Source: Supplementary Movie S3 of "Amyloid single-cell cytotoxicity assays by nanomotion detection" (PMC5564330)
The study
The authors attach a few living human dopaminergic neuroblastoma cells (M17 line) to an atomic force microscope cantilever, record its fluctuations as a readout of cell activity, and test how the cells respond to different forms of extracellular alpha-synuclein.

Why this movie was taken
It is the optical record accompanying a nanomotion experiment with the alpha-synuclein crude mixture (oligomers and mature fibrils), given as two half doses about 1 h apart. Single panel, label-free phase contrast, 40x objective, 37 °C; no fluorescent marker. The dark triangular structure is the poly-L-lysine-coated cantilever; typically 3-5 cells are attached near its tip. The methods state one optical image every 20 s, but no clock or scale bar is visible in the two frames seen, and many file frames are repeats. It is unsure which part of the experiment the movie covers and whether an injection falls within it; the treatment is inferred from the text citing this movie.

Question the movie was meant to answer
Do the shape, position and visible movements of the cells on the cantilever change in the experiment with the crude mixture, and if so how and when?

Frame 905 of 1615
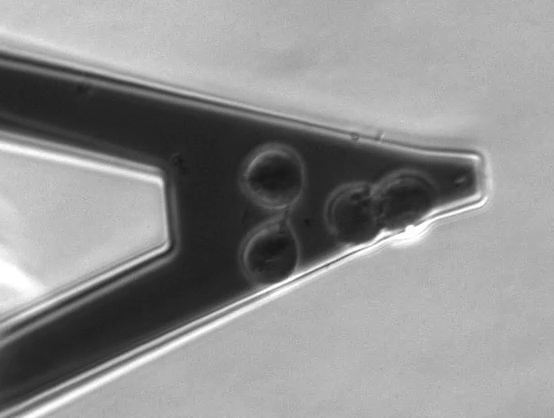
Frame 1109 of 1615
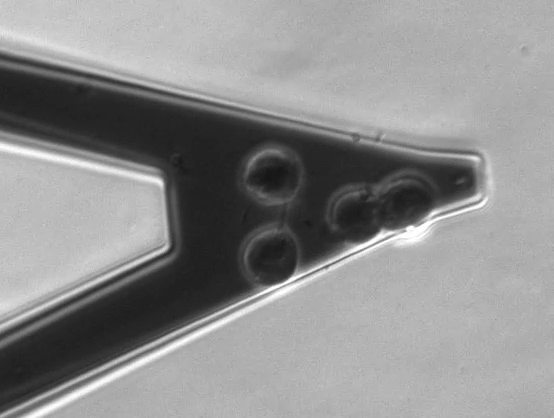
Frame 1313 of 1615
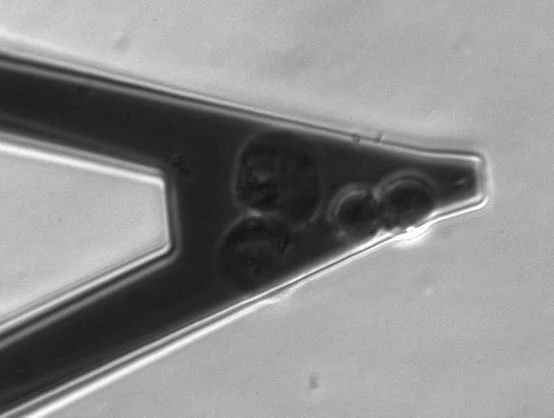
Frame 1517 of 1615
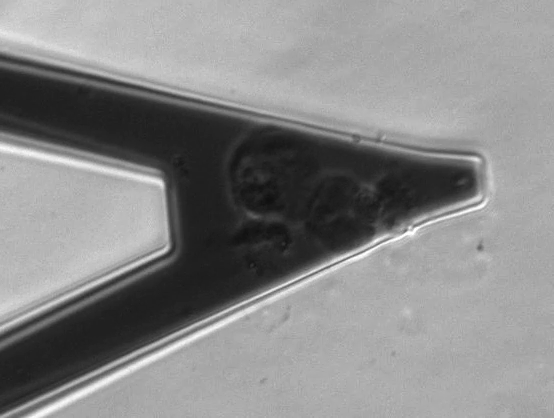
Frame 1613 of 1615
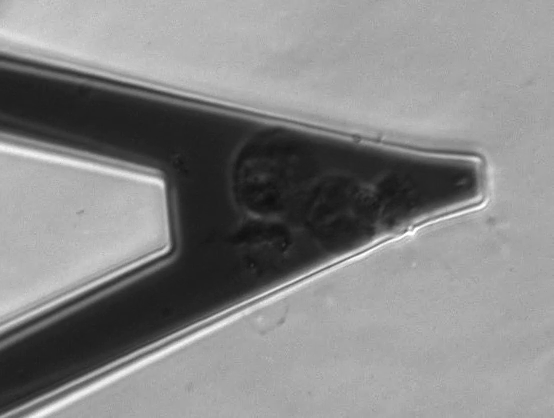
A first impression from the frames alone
Cells compact before they balloon, apparently in both pairs. The far fork cell rounds up and loses about a sixth of its projected area by 1109, then swells. The former overhanging cell also looks smaller and more sharply haloed from about 1106 to 1336, then swells by 1382. A repeated shrink-then-swell sequence would suggest a staged process, for example ion and water loss with contraction followed by pump or membrane failure, rather than passive leakage from the start. Earlier notes stressed the tip pair's unchanged size and did not connect the two compactions.

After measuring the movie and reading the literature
Two of four dying cells shrink before ballooning
In one film of four nerve-like cells dying in an alpha-synuclein experiment, two cells (one in each pair) drew in by roughly 10-23% of their visible outline before ballooning, one drew in less clearly and one did not, and the cause was not tested.

What cannot be tested comes first: this movie has no cell height, volume, ion, caspase or membrane-dye record, so the cause of any compaction is unknown, and no untreated cell could be measured for comparison.

What is seen: two of four cells draw in before ballooning. The far fork cell (F) loses 10-15% of its outline between frames 904 and 1105 and swells from about 1190. The former overhanging cell (O) is steady from 550 to 1000, loses 15-23% by 1200-1340, and swells after 1350; its left margin moves in about 6 px against 0.16 px frame-to-frame noise. The tip cell (T), in the same field and focus, stays within 3% until it swells, and F and O contract at different times, so drift or defocus is not the main cause.

Two details change the reading. F begins earlier than stated, at about 640-840, and the change is directional: the side facing its neighbour pulls away and leaves a thread while its width hardly alters. And the sequence is not a rule: T balloons without it. The near fork cell (N) is equivocal, losing 5-6% after frame 900 or 11% counted from 650, with a nearly flat free margin. O also lost about 9% at 450-550 without swelling for 800 frames.

In the monomer movie (S2) the one measured cell falls from 1.04 to 0.88 with a brighter rim and no swelling before the film ends. This nears the reader's refutation criterion but is weak: the loss mostly reverses an earlier gain, the cells had monomer, and the film may stop too soon. In the buffer movie (S1) one cell seems to round and shrink, by eye only.

I favour rounding with loss of contact followed by separate swelling and lysis (about 55%). Apoptotic shrinkage then secondary necrosis is a serious rival (about 35%): the caption says apoptosis and the order is well described. F's later loss and O's lack of an obvious detachment keep that rival open. The ion-loss and pump-failure proposal is untested.

The paper reports increased activity, then swelling and explosion, and plots cantilever fluctuations, not cell size. I found no compaction mentioned in what I read, nor an alpha-synuclein example in the searches, but shrink-then-lyse is familiar. The finding is real, modest, and n = 2 of 4. A decisive test would measure volume with a caspase reporter in many isolated cells, with and without the crude mixture.

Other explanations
(a) Apoptotic volume decrease then secondary necrosis, about 35%. For: caption M3 says cells 'rapidly undergo apoptosis'; order correct in 2 of 4 cells, possibly 3; halo brightens; shrinkage then lysis is textbook. Against: T skips it; no apoptotic fragmentation noticed; no marker.
(b) The first reader's specific form, ion and water loss then pump or membrane failure, about 8% (a subset of a): untested.
(c) Focus, illumination or drift artefact as the main cause, about 3%: F and O contract at different times while T in the same field stays within 3%. Halo widening does inflate the inner-edge loss.
(d) O reoriented at the cantilever edge or squeezed by T, about 7%, O only: O-T junction is stationary by eye and T does not enlarge until about 1340; rotation not excluded.

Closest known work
Nearest opened: PMC5752838 (passages): apoptotic shrinkage followed by secondary necrosis through DFNA5 pores. Same order of events; differs in having molecular evidence and no alpha-synuclein.
PMC5564330 (source, opened): same movie, swelling and explosion, no compaction reported in what was read.
PMC7723978 (passages): 20-40% volume loss in the primary stage of apoptotic volume decrease; measured volume and ions, whereas here only outline.
PMC3269420 (passages): neuronal volume dysregulation before death; swelling, with shrinkage not identified.
PMC7644884 (opened, keyword search returned only references): abstract proposes cytoskeletal compression for early shrinkage.
PMC10329692 (abstract only): shrinkage and neurite retraction in SH-SY5Y cells, with recovery from some death-like changes.
PMC3001441 (abstract only): alpha-synuclein oligomer membrane permeabilization, no cell shape.
Left as new: only the description that, in this one alpha-synuclein movie, 2 of 4 cells drew in before ballooning. These searches found no such report, which is weak evidence of absence.

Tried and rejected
Frame differences to find repeats: consecutive kept frames always differ (noise or codec), so timing stays in file frames. Unconstrained edge tracing jumps between halo rings, especially N and T and S2, where a drop to about 2900 px2 was a ring switch; replaced by continuity-constrained tracing. Threshold margin tracking failed for F's top, which reached the cantilever border. Focus artefact tested with T as internal control and rejected as main cause. S1 area not measured: flat, low-contrast overlapping cells. My first reading that S2 refutes the finding was weakened: its cell's late loss follows an earlier gain.

